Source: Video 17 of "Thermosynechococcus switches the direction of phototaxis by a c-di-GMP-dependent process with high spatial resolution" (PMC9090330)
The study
The authors use microscopy at 45°C, the normal growth temperature, to study how the rod-shaped thermophilic cyanobacterium Thermosynechococcus vulcanus moves in response to light, and the part played by photoreceptors, the second messenger c-di-GMP and type IV pili (thin surface filaments that bacteria can use to move).

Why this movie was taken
To see pilus filaments directly in living cells. The cells carry a cysteine substitution in the pilus subunit PilA1 (PilA1 S114C), so that it can be labelled with a maleimide-linked dye (DyLight488). The greyscale signal is this dye, excited by a 488 nm laser under epi-fluorescence. Single panel; live cells on glass at 45°C. No lateral light stimulus is mentioned for this movie. Area 39.0 × 29.3 µm. The printed clock runs from 0.00 to 5.95, with no unit shown, most likely seconds; the methods give 0.1 s resolution, but the clock and frame count suggest about 0.05 s per distinct frame.

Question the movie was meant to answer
Where on the cells are labelled filaments seen, and what, if anything, do they do over time?

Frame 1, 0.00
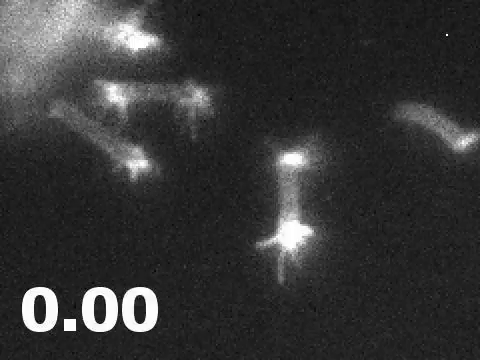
These rod-shaped cyanobacteria crawl over surfaces with type IV pili, filaments of PilA1 subunits. In type IV pilus systems generally, an envelope-spanning machine assembles pilin from the inner membrane into a filament, powered by the ATPase PilB. The tip sticks to a surface, and PilT-driven disassembly reels the filament in, pulling the cell forward. In phototaxis, photoreceptors and c-di-GMP are thought to influence where and when this machinery works. Here the cysteine in PilA1 takes up maleimide dye, so the filaments themselves can be watched for extension, retraction or loss.

At the start, labelled pilin is concentrated at the cell poles. The central cell, about 6 µm between its two bright ends, carries signal at both, but clear filaments only at the brighter one: one runs about 2–3 µm beyond the pole along the cell's axis, and shorter, thicker projections, perhaps bundles, splay sideways. A neighbour has labelled poles at both ends and a faint filament at one. The polar glow probably merges crowded short pili with unassembled pilin; the dim cell bodies could reflect membrane pilin or pigment autofluorescence. The sides show no obvious filaments. One frame cannot tell whether any pilus is growing, retracting or attached.

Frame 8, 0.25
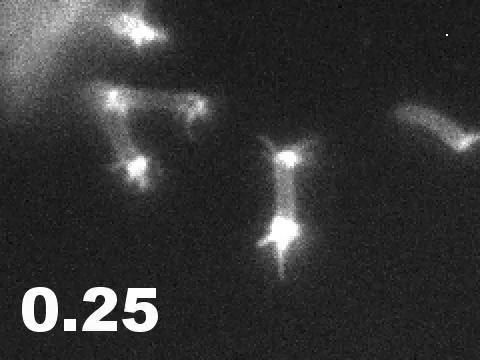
Pili shorten at two cells in ways that fit retraction. At the central cell's brighter pole, the axial filament's tip draws back about 0.4 µm, at roughly 2 µm/s, while the pole does not follow it; the shaft nearer the cell stays equally bright, so an unattached pilus being disassembled is a better reading than simple loss of focus, though tilting is not excluded. The same cell slides about half a micron sideways, both ends together, toward a side filament whose tip stays nearly in place. An anchored pilus retracting would look like this, but drift could mimic it.

On the neighbour labelled at both poles, one pole advances about 0.8 µm toward the fixed tip of a filament. A second neighbour pivots about 30° on its labelled pole, its dim end sweeping several microns in about 0.2 s, too fast for pilus pulling and more like a loose end moved by flow, thermal motion or a released attachment.

The central cell's dimmer pole now shows a splayed pair of pili about 1.5–2 µm long. They sharpen within roughly 0.1 s, so they more likely swung into focus than were assembled.

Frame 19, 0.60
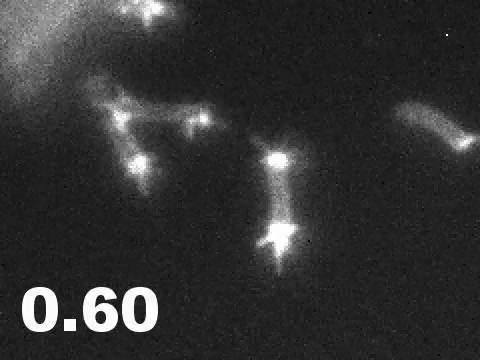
A likely pilus retraction continues on the neighbour labelled at both poles. A short filament at its free pole keeps its tip fixed while that pole advances just over 1 µm toward it in 0.35 s, at about 3 µm/s, close to the retraction speed reported for a thermophile, Thermus (PMC12024867). The cell slides broadside as it does so, its other labelled pole crossing the dim-ended neighbour by about 1.2 µm. Movement perpendicular to the long axis, with pili extended to one side at both poles, is known in this species (PMC12288463), so this may be pulling at both ends, although contact or flow may help. A cell beyond this pair moves the opposite way and the curved cell barely moves, which argues against stage drift or uniform flow.

On the central cell, the axial filament's tip recedes a further 0.3–0.4 µm and then stops at about 0.45, with the pole still in place, as if retraction had paused or the tip had caught. Its dimmer pole swings almost 1 µm sideways while the brighter pole stays put, probably held by attached pili. The dimmer pole's filaments fade and reappear within about 0.1 s, supporting motion through focus over assembly.

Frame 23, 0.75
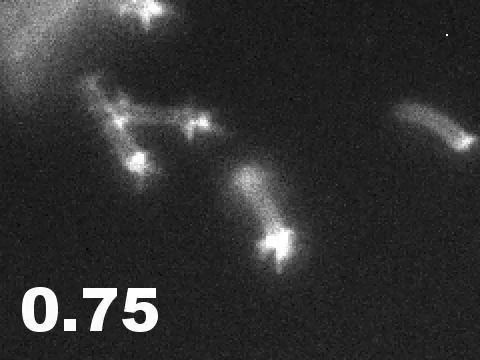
The central cell pivots on its piliated brighter pole while its dimmer pole swings free. That dimmer pole sweeps nearly 3 µm sideways in 0.15 s, speeding up to more than 20 µm/s, several times faster than the likely retraction seen earlier. Its faint filament lies well off the line of travel, nearer to the cell's long axis, so that pilus is probably not pulling it; flow, thermal motion or release of an attachment fits better. The pole's label blurs as it swings, probably because that end lifts off the glass, which would also hide its pili without their being retracted.

At the brighter pole, the tips of the axial and side filaments stay nearly fixed, as anchored pili would, while the pole moves about 0.6 µm toward the axial tip. The axial filament that earlier shortened without moving the pole now shortens from its cell end, at 3–4 µm/s, consistent with a pilus that has attached and is pulling, although the cell's tilting and rotation could produce the same change.

The overlapping neighbours shift only slightly and the curved cell hardly moves, so stage drift cannot explain the swing.

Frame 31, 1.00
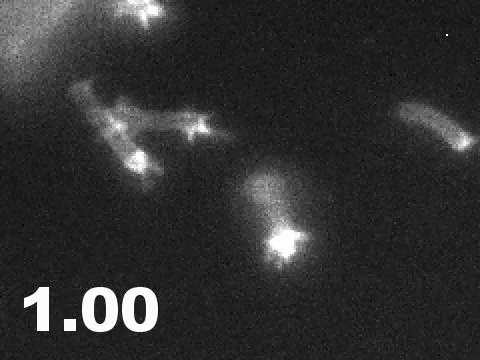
The central cell tips up off the glass, probably, while its brighter pole stays tethered by pili, and its swing stalls and turns back. The dimmer pole goes only a few degrees further by 0.80, hangs there until about 0.95, then starts back the other way. A reversal is hard to explain by steady flow; recoil of the tether, thermal motion or pulling by unseen pili would allow it. That end blurs further and the cell's projected length falls from about 6 to 5 µm, as expected if it is rising. The anchored pole shifts only about half a micron. Its filaments now form a shorter, star-like fringe: a cell seen more end-on would show its polar pili radiating this way. Some may be retracting, but tilt alone could shorten them.

The dim-ended neighbour also pivots on its brightest pole, its far end moving steadily by about 1 µm. Two short pili become distinct at the fixed pole, with no pole advance to suggest pulling. On the neighbour labelled at both poles, an axial filament sharpens to nearly 2 µm, but small movement through focus could explain both changes without assembly.

The curved cell stays still.

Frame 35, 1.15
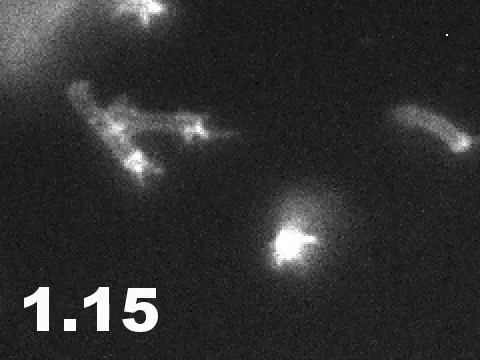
The central cell probably rears up further on its piliated pole, now held close to end-on to the glass. Its dimmer end sweeps back across, opposite to its first swing, by 3 µm or more in projection, and dissolves into haze as the projected length drops from about 5 to nearer 3 µm. The bright pole moves only about half a micron, as a short pilus tether acting as a pivot would allow. Rod-shaped cyanobacteria can walk upright on a single pole, this species among them (PMC12288463), so pili could hold or drive this posture; flow or thermal motion could also contribute.

The thick side projection at that pole becomes distinct within about 0.05 s, then moves little relative to the pole. Rotation into focus explains this better than pilin assembly.

On the neighbour labelled at both poles, the axial pilus persists and appears slightly longer while its pole slips back a few tenths of a micron, so it shows no retraction now; extension and refocusing remain indistinguishable.

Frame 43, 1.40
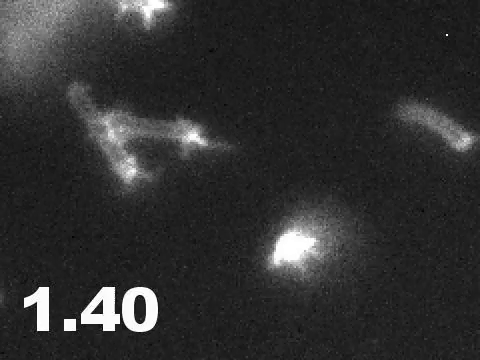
The overlapping neighbours move their piliated poles the same way while their pili travel with them, so pulling by these visible filaments probably isn't driving the motion. The dim-ended cell's brightest pole, which served as a fixed pivot earlier, now moves nearly 1 µm over 0.25 s while its opposite end shifts less. If pili held that pole before, they have probably slipped, released or bent. Its side filament keeps roughly its length as its tip follows the pole. The cell labelled at both poles continues broadside by about 0.7 µm, both ends together, carrying its long axial pilus with it; that tip is therefore not firmly anchored. Contact between the cells could couple their movement, although local flow or unseen pili could contribute.

The central cell stays nearly upright on its bright pole, which moves only a few tenths of a micron. Its out-of-focus end keeps turning in the same sense, by roughly 40°, most of it in the first 0.1 s, and the polar fringe broadens into a wedge as individual pili become harder to separate. Rotation about the tether explains this better than pilus growth. The curved cell stays almost still.

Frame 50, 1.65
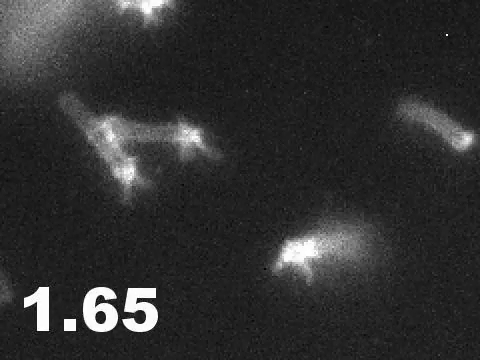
The central cell comes back down from its near-upright posture while its piliated pole remains the pivot. Its out-of-focus body lengthens in projection from about 3 to nearer 5 µm, mostly in the last 0.1 s, with little further turning, as expected if the free end is sinking toward the glass in the direction it already leaned. The pole itself moves less than a micron. The wedge of label there resolves into two leg-like projections 1–1.5 µm long; because this happens as the cell comes down, refocusing or reduced overlap explains it better than pilin assembly. These pili, or bundles, probably form the tether, and seeing them again suggests that they had been blurred or overlapped while the cell stood up, not retracted.

On the neighbour labelled at both poles, the long axial pilus swings about 20° from its base, mainly within 0.1 s, with little change in length. Its tip is evidently free, so it is probably not bearing load. The dim-ended cell again pivots near its piliated pole, its dim end moving about 1 µm, so that pole has probably regained some hold after its earlier slip.

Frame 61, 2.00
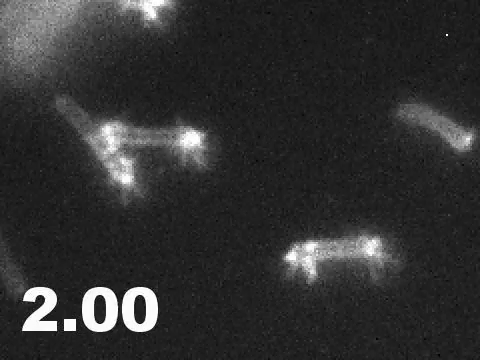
The central cell settles back flat with its polar pili intact, which strongly supports tilting out of focus, not pilus loss, as the reason its free end vanished. Over about 0.3 s that end sharpens, the full length of about 6 µm returns, and a splayed set of pili reappears there, too closely tied to refocusing to need new assembly. At the tether pole, the dense glow spreads into separate bright spots, so part of its earlier brightness probably came from viewing label end-on. One leg-like pilus or bundle keeps its tip almost fixed while the body settles, as an attachment would. What drives the descent isn't visible; flow, gravity or pulling by unseen pili could contribute.

The neighbour's long pilus keeps swinging, by roughly another 30° about a nearly stationary pole, and it looks shorter and fainter. Its free tip argues against load-bearing; retraction without attachment is possible, but tilting out of focus explains the change equally well.

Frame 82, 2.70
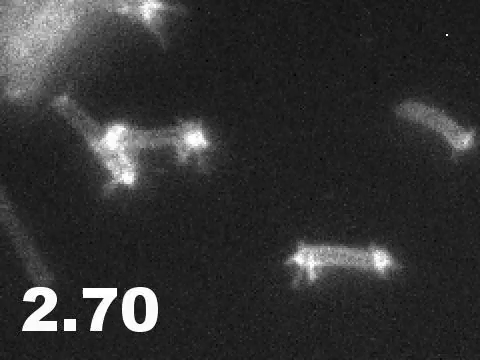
The central cell, now flat with both poles piliated, begins to slide broadside toward a probable anchor. The thicker leg-like projection at its tether pole keeps its tip fixed to about 0.1 µm throughout, while from about 2.50 the body moves roughly 0.5 µm toward that tip and the exposed leg shortens from about 2 to 1.4 µm. Because the cell closes on a tip that stays put, retraction of an attached pilus or bundle fits better than refocusing, though flow could help push it. At the opposite pole, a filament sharpens to roughly 2.5 µm near the cell axis and one about 1.5 µm long remains at 2.70; it fades in between, so these may be different pili, and that pole's path is irregular.

The dim-ended neighbour loses its forward-pointing pili from view, and by 2.35 a side filament about 1 µm long appears at its almost stationary pole. Rolling of the cell could produce both changes, though new extension isn't excluded. On the neighbour labelled at both poles, faint pili remain resolvable and reach about 2 µm again, weakening the idea that its long pilus had retracted.

A weakly labelled cell slides broadside into view by about 1.5 µm without resolvable pili, so passive drift is plausible.

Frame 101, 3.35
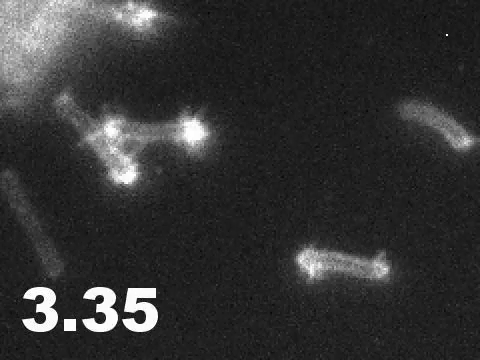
The central cell goes on closing on its anchored leg. The thicker projection at its tether pole becomes a stub with its tip still in place, while both ends of the body move about 0.5–0.7 µm toward that tip, so slow retraction of an attached pilus or bundle remains the likely reading. The thinner leg fades by about 3.15. The opposite pole loses its axial filament and shows one about 1 µm long on its other side; rolling would explain this exchange, though retraction and new extension remain possible.

On the neighbours, pili change without productive pulling. The free pole of the cell labelled at both ends brightens into a dense glow with short radiating pili, as the central cell's did when it tipped up, so this end may be tilting. The dim-ended cell's side pilus disappears without its pole advancing toward the tip. Its dim end briefly shows a filament just over 1 µm long at about 2.90–3.10, so that pole is piliated too, though sparsely or less well labelled.

The weakly labelled cell, 9–10 µm long, drifts broadside by just over 1 µm, almost pausing at 3.00–3.20, without resolvable pili, which strengthens the case for passive drift.

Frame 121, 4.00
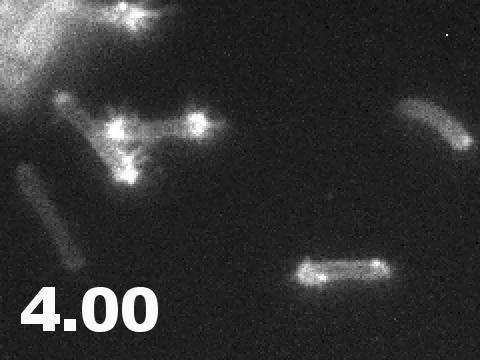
The central cell reaches its anchored leg in a short, fast step. By 3.50 the body has jumped about 0.7 µm in 0.15 s, at roughly 5 µm/s, toward the stub's nearly fixed tip, and the stub ends as a bright spot on the cell flank. Both ends shift together, so an extra push is possible, but closing on a fixed tip is what retraction of an attached pilus would do. At the opposite pole, a side filament about 1 µm long pointing the other way persists until 3.65, carried along by the cell, then dwindles to a bright spot by 4.00 as that pole moves about 0.4 µm back toward it. A pilus turned end-on would also look like a spot, so pulling there isn't established.

On the neighbour labelled at both poles, the broad polar glow shrinks while an axial pilus lengthens steadily from about 3.60, reaching 1–1.5 µm by 4.00. The tip's smooth advance, 1.5–2 µm/s, suits extension, but the compacting glow means that settling back into focus could contribute.

The weakly labelled cell drifts broadside at about 3 µm/s, slowing after 3.90, without resolvable pili, probably passively.

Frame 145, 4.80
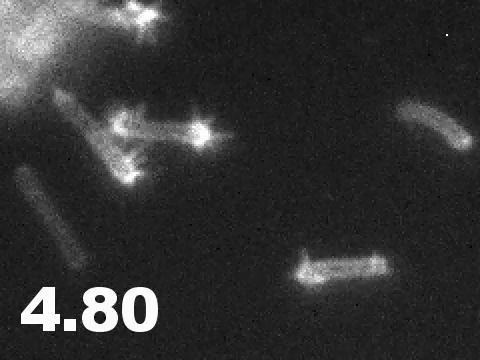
The neighbour labelled at both poles probably extends a pilus and begins to retract it. Its axial pilus lengthens steadily by almost 1 µm until about 4.50–4.60, then recedes by about half a micron. A smooth rise and fall in one direction fits assembly then disassembly better than random refocusing, but the pole also shifts about 0.8 µm sideways and the opposite pole's glow opens into a curved fringe, so rolling is not excluded. A thin side pilus at the same pole is clear from 4.15 and shortens or fades by 4.80.

The cell beside the bright mass lurches about 1 µm along its own axis between 4.55 and 4.80, toward an axial pilus that shortens. The visible part of the cell moves as a unit while the mass stays put, so this is real travel, and a pilus pull is a good candidate.

The central cell regains a short side pilus at its tether pole, distinct by 4.65, while its bright flank spots become diffuse, which points to slight rolling.

The weakly labelled cell slows to a halt by about 4.30–4.60, then begins to edge back the way it came.

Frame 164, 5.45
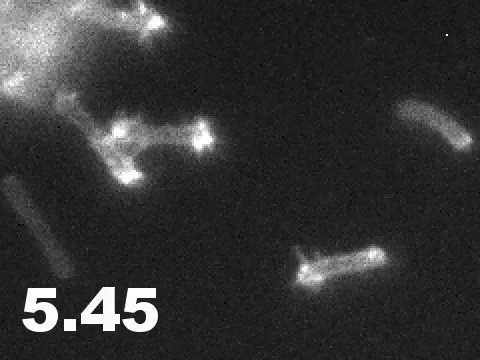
The axial pilus of the neighbour labelled at both poles now shortens without pulling the cell. About 1.5 µm long at first, it dwindles progressively at roughly 2 µm/s and is unresolvable by 5.45, while the pole hardly moves toward it. Following its steady lengthening, this completes what looks like one extension and retraction of a pilus that never held, although the polar label also separates into two bright spots near 5.35, so rolling or tilting may contribute.

The dim-ended neighbour shows a short crossbar of label at its dim end from about 5.10, further evidence for pili there.

The central cell turns slightly on its tether pole as its other pole moves about 0.6 µm sideways. A thin side pilus persists at the tether and leans outward, reaching about 1–1.5 µm; bending or rotation could expose more of it without new assembly. A short side pilus at the opposite pole becomes clear around 5.00–5.25, then fades without a distinct pull.

The weakly labelled cell drifts back by just over 1 µm, up to about 2.4 µm/s, with no resolvable pili. Such a reversal fits shifting local flow; the curved cell stays still, arguing against stage drift.

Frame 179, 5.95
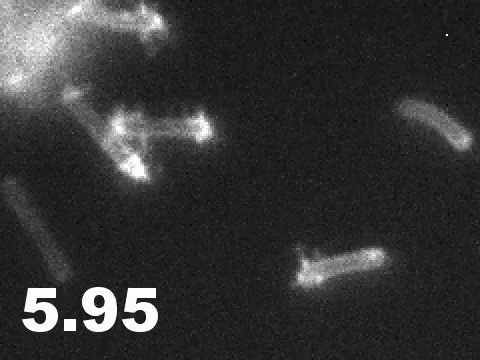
The overlapping neighbours move together again, so visible pilus pulling probably isn't their main drive. The free pole of the cell labelled at both ends shifts about 0.8 µm sideways, mostly in the last 0.2 s, while the dim-ended cell moves about 0.7 µm the same general way at both ends. Mechanical coupling or local flow fits better. A curved filament now arches across the gap between the two bodies, probably one or more pili touching the neighbouring cell, which would be one way to couple them. The dim-ended cell's main polar label narrows from a broad cap into a point along the cell axis; pili bundling or the cell turning could do this, and no pilus with a fixed tip leads the motion.

The central cell stays put with its side pilus persisting at the tether pole. A shorter filament beside it becomes clear by 5.60 and remains; slight rolling or new extension could reveal it, but it produces no pull.

The weakly labelled cell pauses after its return drift, supporting intermittent local flow. In this last half second pili persist at or near the poles and none clearly pulls its cell.

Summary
Type IV pili are PilA1 filaments that, in related systems, PilB-type motors extend and PilT-type motors retract, so an attached filament can pull the cell. Here labelled pili radiate from cell poles and change within tenths of a second. Several shorten while their cell closes on a nearly fixed tip: on the neighbour labelled at both poles (0.00–0.60, about 3 µm/s), at the central cell's brighter pole (0.60–0.75), and at its leg-like pilus (2.50–3.50), whose tip holds for almost 2 s while the body travels about 1.7 µm to it. From 0.60 the central cell swings on its more piliated pole, stalls at 0.80, swings back, probably rears up by 1.15, and settles flat by 2.00, roughly at right angles to its start. That pole shifts only about 2 µm, so its pili probably tether it. The neighbour labelled at both poles moves about 3.7 µm broadside in the first 2 s; other cells make shorter moves, and the curved cell stays still. Tilting, rolling and shifting local flow also move cells: the weakly labelled one drifts in, stops and drifts back.

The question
The movie answers the location clearly and the dynamics fairly well. Resolvable filaments lie at or near the poles, often at both ends, with none evident along the mid-cell sides (0.00, 1.65, 5.95), although out-of-focus pili could be missed. Shortening toward a fixed tip (0.00–0.75, 2.50–3.50) is what retraction of an attached pilus should look like. Shortening with the pole in place (0.10–0.45, 4.60–5.45) fits retraction of an unattached one. The clearest candidate for extension is a neighbour's axial pilus that lengthens smoothly at 1.5–2 µm/s from about 3.60 to 4.55 before receding. These speeds are of the same order as the 1 µm/s extension and 3 µm/s retraction reported for the thermophile Thermus (PMC12024867). Cells also rotate and move through focus, so single events are not proof. Nothing here tests a response to light.

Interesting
First, a cell can turn sharply while held at one pole (0.60–2.00), and cells can move broadside (0.00–2.00, 2.50–3.50). Upright walking and perpendicular movement are known in this species (PMC12288463). I am fairly confident of the pivoting and the broadside travel, less so of the upright tilt; whether pili drive the turning is unknown. Three-dimensional imaging of wild-type, *pilB* and *pilT1* mutants, with flow controlled, would test this.

Second, cells and poles carry unequal label. The central cell has more at one pole at first, the curved cell is labelled mainly at one end, and the drifting cell shows almost none. One neighbour's dim end nevertheless shows filaments at times (2.90–3.10, 5.10–5.95). Piliation or pilin exposure may vary, perhaps affecting attachment, but uneven dye uptake could explain it. Pairing dye with a tagged PilB and electron microscopy of the same cells would help.

Third, the axial pilus that extends and recedes without moving its pole (3.60–5.45) may be a cycle of probing for a foothold, and the central cell's axial pilus may show the other outcome: its tip recedes, stops, and the pole then moves toward it (0.10–0.75). My confidence is moderate because rolling or tilting could contribute. Immobilised *pilT1* mutants, imaged in three dimensions, should show fewer such events.

